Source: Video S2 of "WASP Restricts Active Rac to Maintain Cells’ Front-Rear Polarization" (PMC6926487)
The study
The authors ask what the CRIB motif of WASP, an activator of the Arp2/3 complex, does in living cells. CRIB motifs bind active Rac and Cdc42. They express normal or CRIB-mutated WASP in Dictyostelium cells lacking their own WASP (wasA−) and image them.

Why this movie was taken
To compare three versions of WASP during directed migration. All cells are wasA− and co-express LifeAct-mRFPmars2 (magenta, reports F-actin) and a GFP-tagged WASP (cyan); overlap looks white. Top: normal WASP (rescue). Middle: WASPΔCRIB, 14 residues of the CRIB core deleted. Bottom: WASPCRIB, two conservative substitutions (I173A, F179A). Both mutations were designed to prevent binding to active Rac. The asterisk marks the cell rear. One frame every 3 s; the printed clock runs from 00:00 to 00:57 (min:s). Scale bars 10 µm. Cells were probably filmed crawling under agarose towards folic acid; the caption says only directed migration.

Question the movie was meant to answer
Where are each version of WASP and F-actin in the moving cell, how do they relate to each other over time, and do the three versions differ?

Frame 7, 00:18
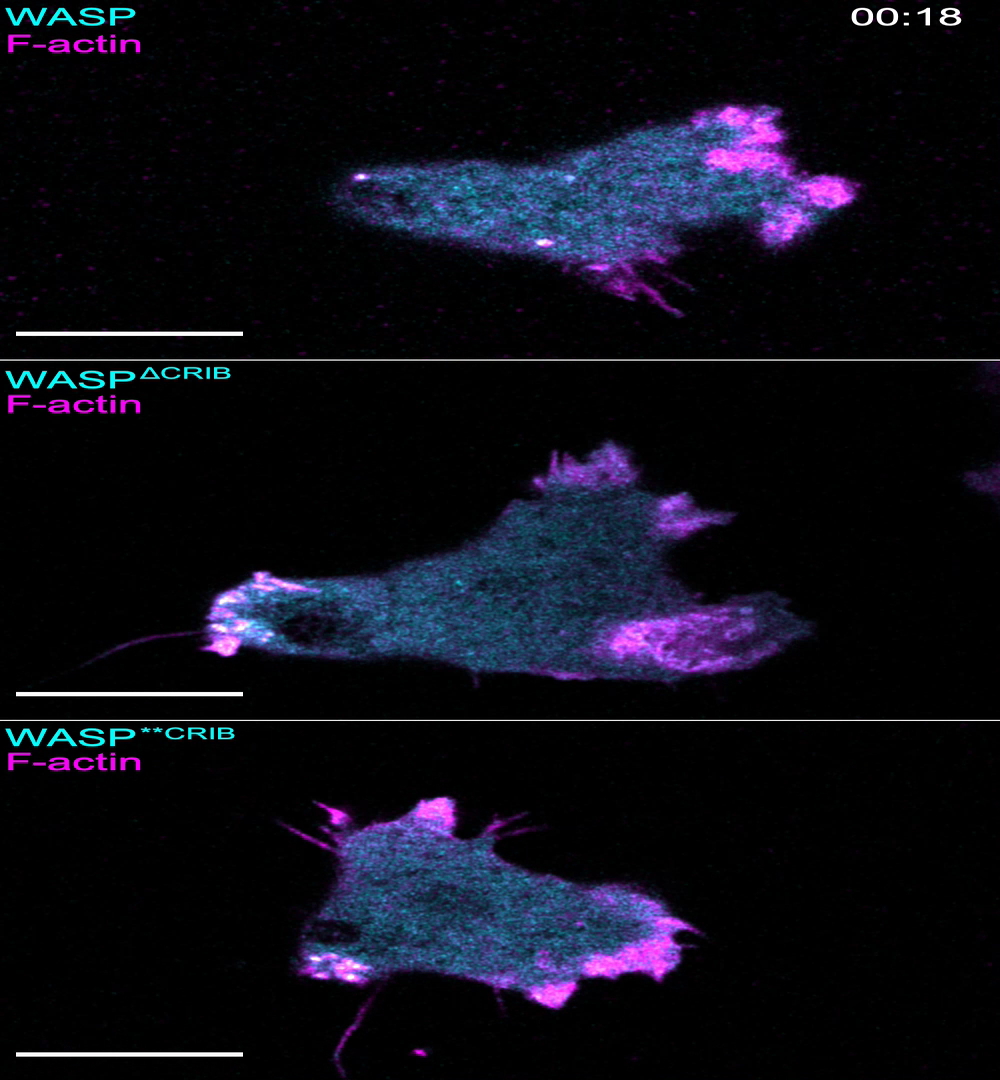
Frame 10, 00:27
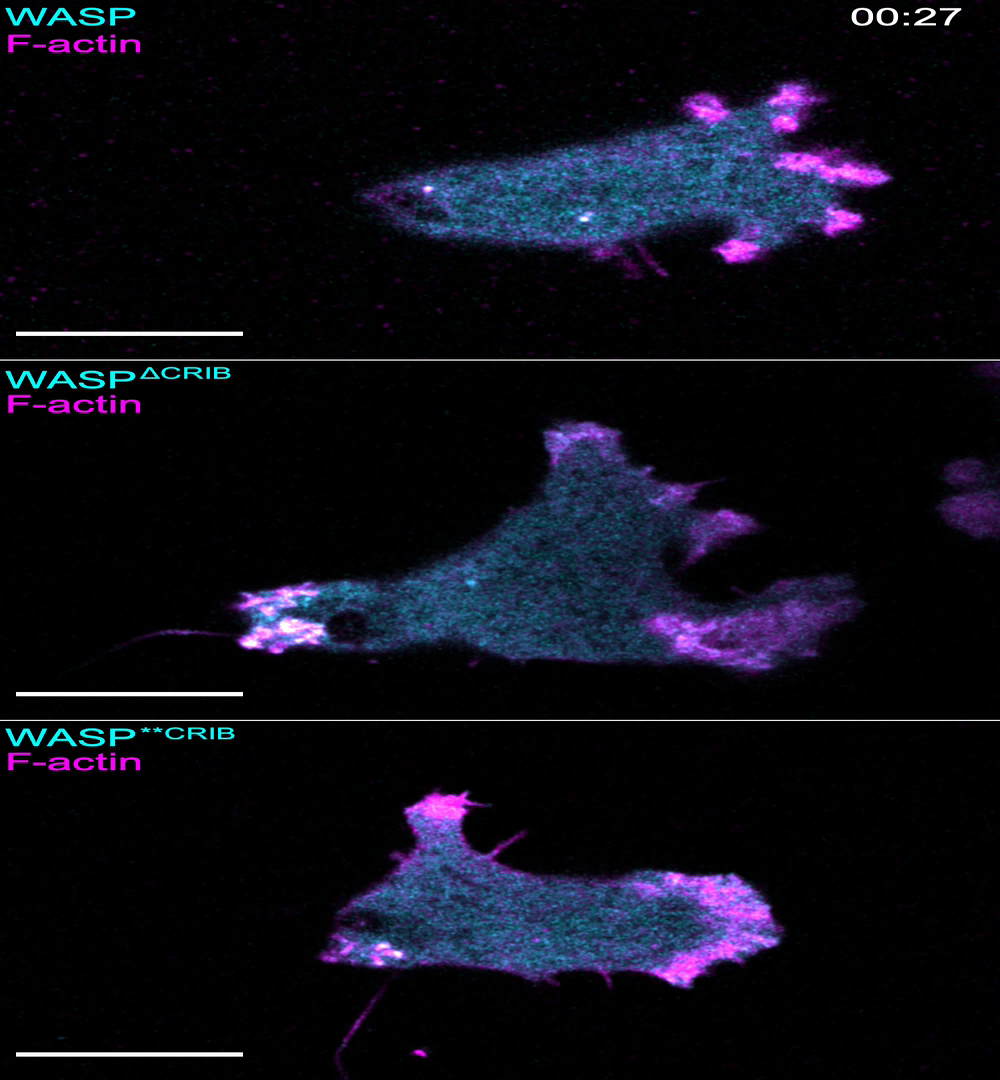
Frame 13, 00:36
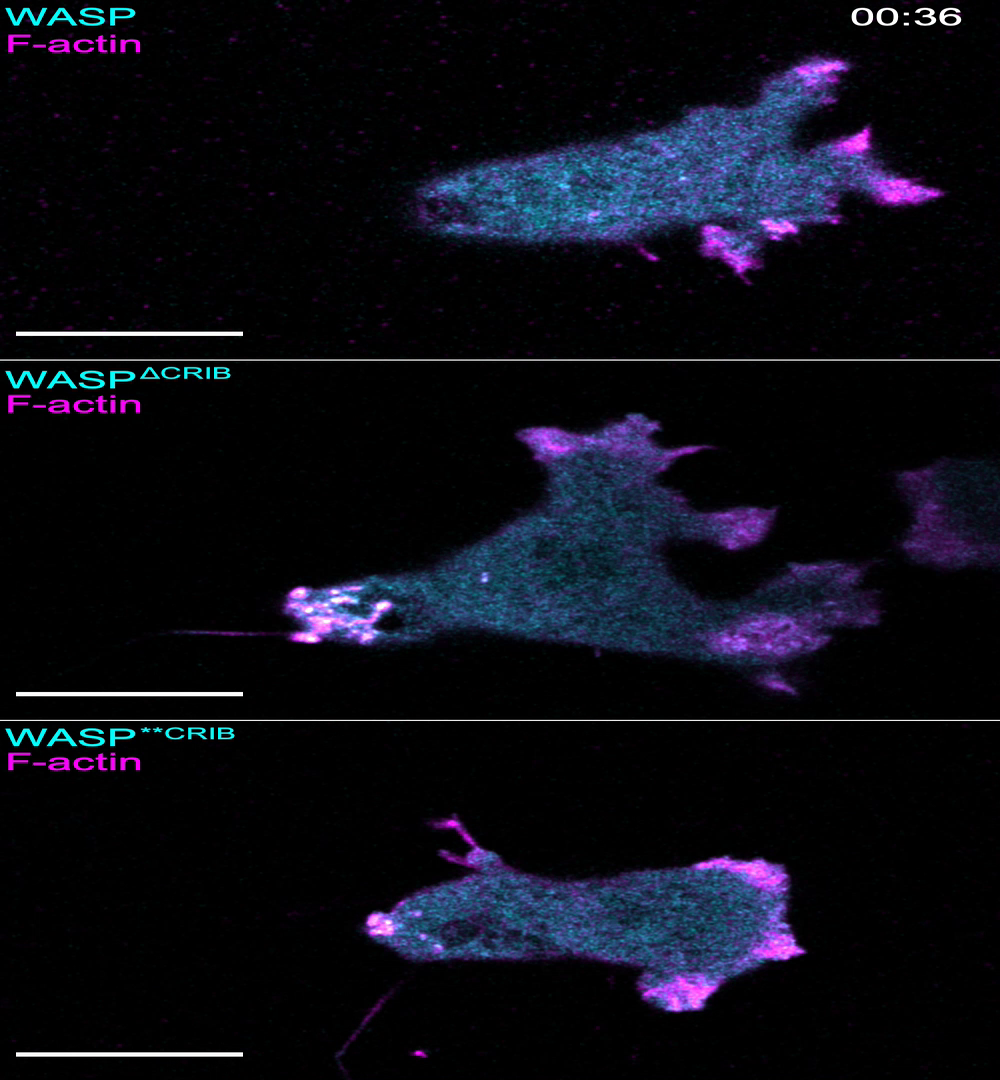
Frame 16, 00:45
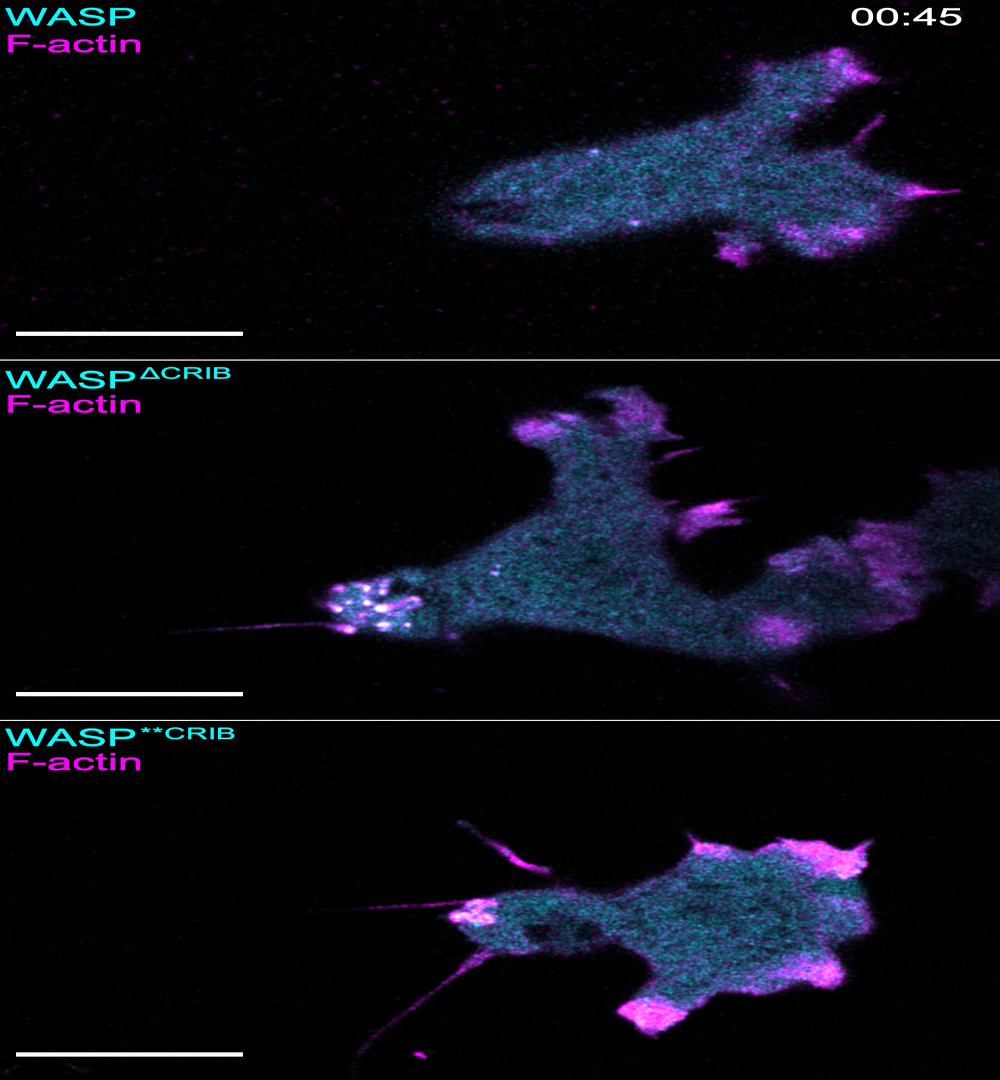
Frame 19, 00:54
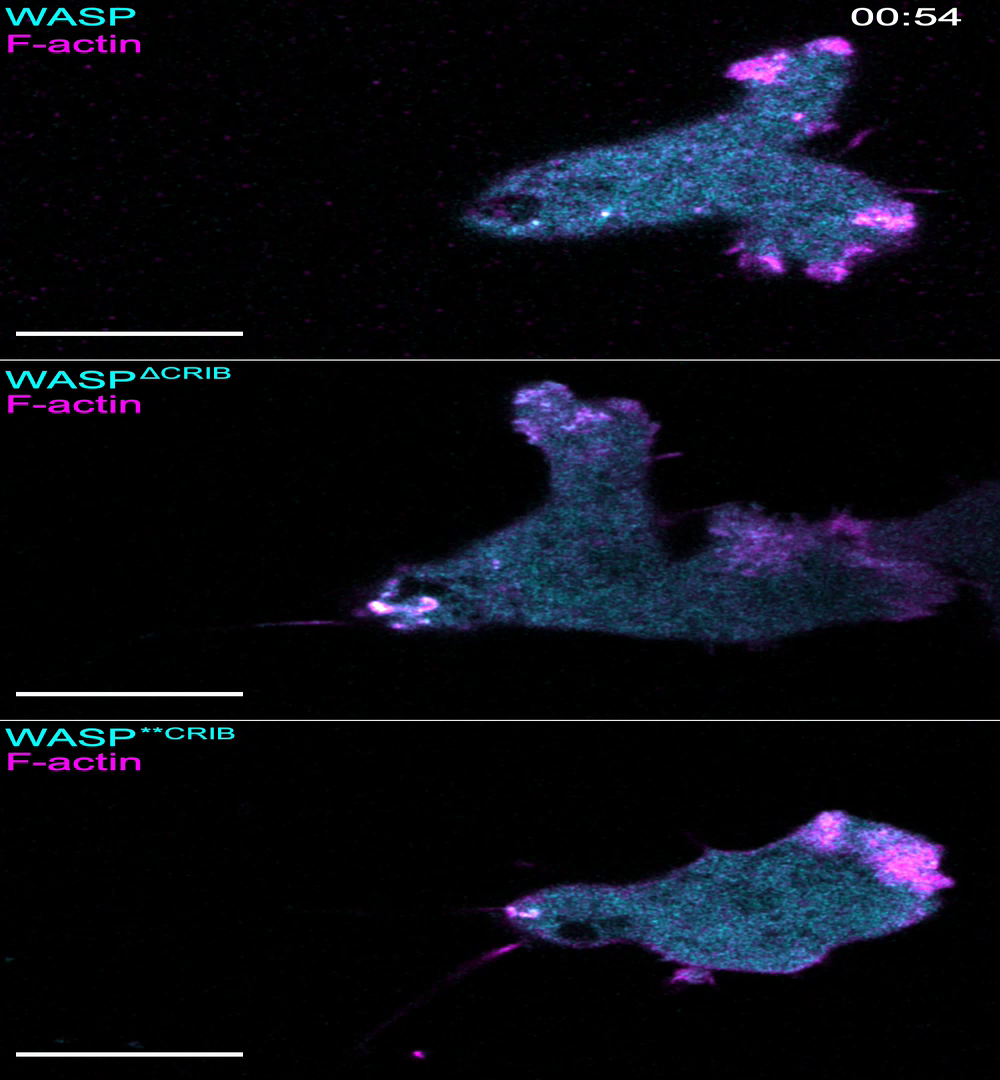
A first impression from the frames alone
A long-lived mid-body WASP site drifts slowly while the tail assembly catches up with it. Seen: the WASPΔCRIB spot moves forward only about 1.5-2 µm from 00:15 to 00:57, while the rear advances much further. By eye, the gap between rear tip and spot falls from about 12 to about 6 µm. The site is neither fixed to the substrate, like the rescue spots, nor carried along with the cell body. Established: rescue-type bursts at clathrin pits normally end within seconds, so the tail has no time to reach them. Inference: a site that fails to finish is overtaken by the tail, and the tail patches could be a collection of such sites. This is the only possible precursor caught on its way, and the movie ends before it arrives.

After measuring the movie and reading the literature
Slow mutant WASP spot approached by cell's tail
In one crawling amoeba carrying WASP without its Rac-binding motif, one small mid-body WASP site (1 of 1 followed) lasted at least 45 seconds and drifted forward slowly while the faster cell rear closed about half the distance to it; the long lifetime is already plotted in the paper, and no such site was seen to reach the tail.

Whether this site ever joins the tail is untested: the movie ends first, and clathrin was not imaged. What follows rests on one site in one cell.

WASP normally arrives at clathrin pits in a brief burst, triggers actin and leaves with the pit. The paper shows that WASPΔCRIB still reaches pits and makes actin but stays much longer, 53 s on average against 7 s. The reader saw a mid-body WASPΔCRIB spot approached by the tail and suggested that tail patches are a collection of such overtaken sites.

The approach is real. The spot appears at frame 5, is detected in every frame from 6 to 20, and is the only strong WASP spot in its neighbourhood for 11 straight frames. It drifts about 2.5 µm in 42 s while the rear tip advances 7.9 µm. The rear-to-spot gap falls from about 12.3 to 6.6 µm, close to the reader's estimate.

Three details qualify it. The spot becomes a doublet at frames 11-12, so it may be two neighbouring events. It carries WASP for about 15-18 s before clear actin. And rescue spots are not all fixed to the substrate.

The precursor idea has no clear arrival behind it. Tail actin is highest at frame 1, before the site exists. It does rise 16% from frame 6 to 11, then falls about fivefold, perhaps partly through defocus. At frame 11 a bar of WASP and actin appears at the tail's front without an actin spot seen arriving; this looks like assembly in place, though tail advance contributes and WASP-only arrivals were not tested. In the other direction, two faint slow WASP tracks at the tail margin are passed by the tail front, and several mmc4 tracks end nearer the tail than they began. Both are too ambiguous to count, so a minor contribution remains open. By eye, neither of two mutant cells in mmc4 shows an isolated mid-body site followed into the tail.

The simplest account is a long-lived, slowly moving site approached by a faster rear. Its lifetime is ordinary for this mutant; wasA- cells are known to trap pits for about 198 s, and crawling Dictyostelium pass structures left stationary on the substratum. The paper reports long lifetimes and rear clustering and remarks that components may be passively drawn to the uropod; I found no plot of position relative to the rear. It is one modest illustration of known behaviour, and needs many tracked sites to mean more.

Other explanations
R1. Tail patches come mainly from overtaken mid-body sites (about 5%; as a minor contribution about 30%). For: closing gap, long lifetimes in Fig 4G, the two marginal tracks above, tail actin rising 16% at frames 6-11. Against: 0 clear arrivals, tail full before this site exists, apparent in-place assembly.

R2. Two successive or neighbouring short events linked as one (about 30%; the closing gap would remain). For: two peaks, brighter one changing. Against: the lower peak alone can be followed from about frame 6 to frame 17, at least 33 s.

R3. An internalised, actin-coated vesicle rather than a membrane pit (about 15%). For: drift begins shortly before actin arrives; doublet. Against: slow movement, WASP retained, Fig 3 colocalisation with clathrin. Cannot be separated here.

R4. Noise or stage drift (under 3%). Against: detected at SNR>8 in 11 straight frames with no other WASP detection in the box; it stands still at frames 6-8 while the rear moves about 15 px per frame.

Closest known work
Nearest: PMC6926487 (source; opened). Same: long-lived, F-actin-positive WASPΔCRIB puncta enriched in the enlarged rear. Left as new: the slow drift and closing gap of one mid-body site, and its WASP-only start.

PMC5800805 (Davidson et al. 2018; opened). Same: wasA- Dictyostelium; clathrin puncta trapped on the basal membrane 198 s against 44 s, poor tail retraction. Differs: those pits lack WASP; the passages read do not describe the tail overtaking pits.

PMC3770602 (opened). Same mechanics: in crawling Dictyostelium, lateral projections stay stationary relative to the substratum while surface receptor label advances with the cell. Differs: projections, not endocytic sites.

PMC4161027 (epsin loss; abstract only). Same: stalled coated pits with disturbed actin coupling. Differs: mouse fibroblasts, no overtaking.

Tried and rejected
The first tracking run printed nothing and was repeated. Automatic tracks in mutant tails follow texture, so they are not used as lifetimes.
In mmc4, 4 of 6 (ΔCRIB) and 6 of 10 (CRIB) tracks first detected more than 4 µm from the tail centre ended within 4 µm. Taken at face value this favours incoming sites. I give it little weight either way: the tail-centre estimate jumps (x 863, 920, 936, 898) and most tracks start only 4-6.5 µm away, inside or beside the enlarged rear. Likewise the 18 and 15 tracks first detected within 4 µm are only weak evidence for local recruitment.
Duplicated frames: no near-zero frame differences. Bleaching as the main cause of tail loss: not supported.
The actin spot at frame 1 (SNR 10.8, about 16 µm ahead of the rear, gone at frame 2) as a mid-body WASP site that dissolved: only suggestive, WASP SNR 4.5.
Not measured: WASP content of the tail over time, WASP in the corridor ahead of it.
A search for clathrin in translocating Dictyostelium did not return the Damer and O'Halloran paper.

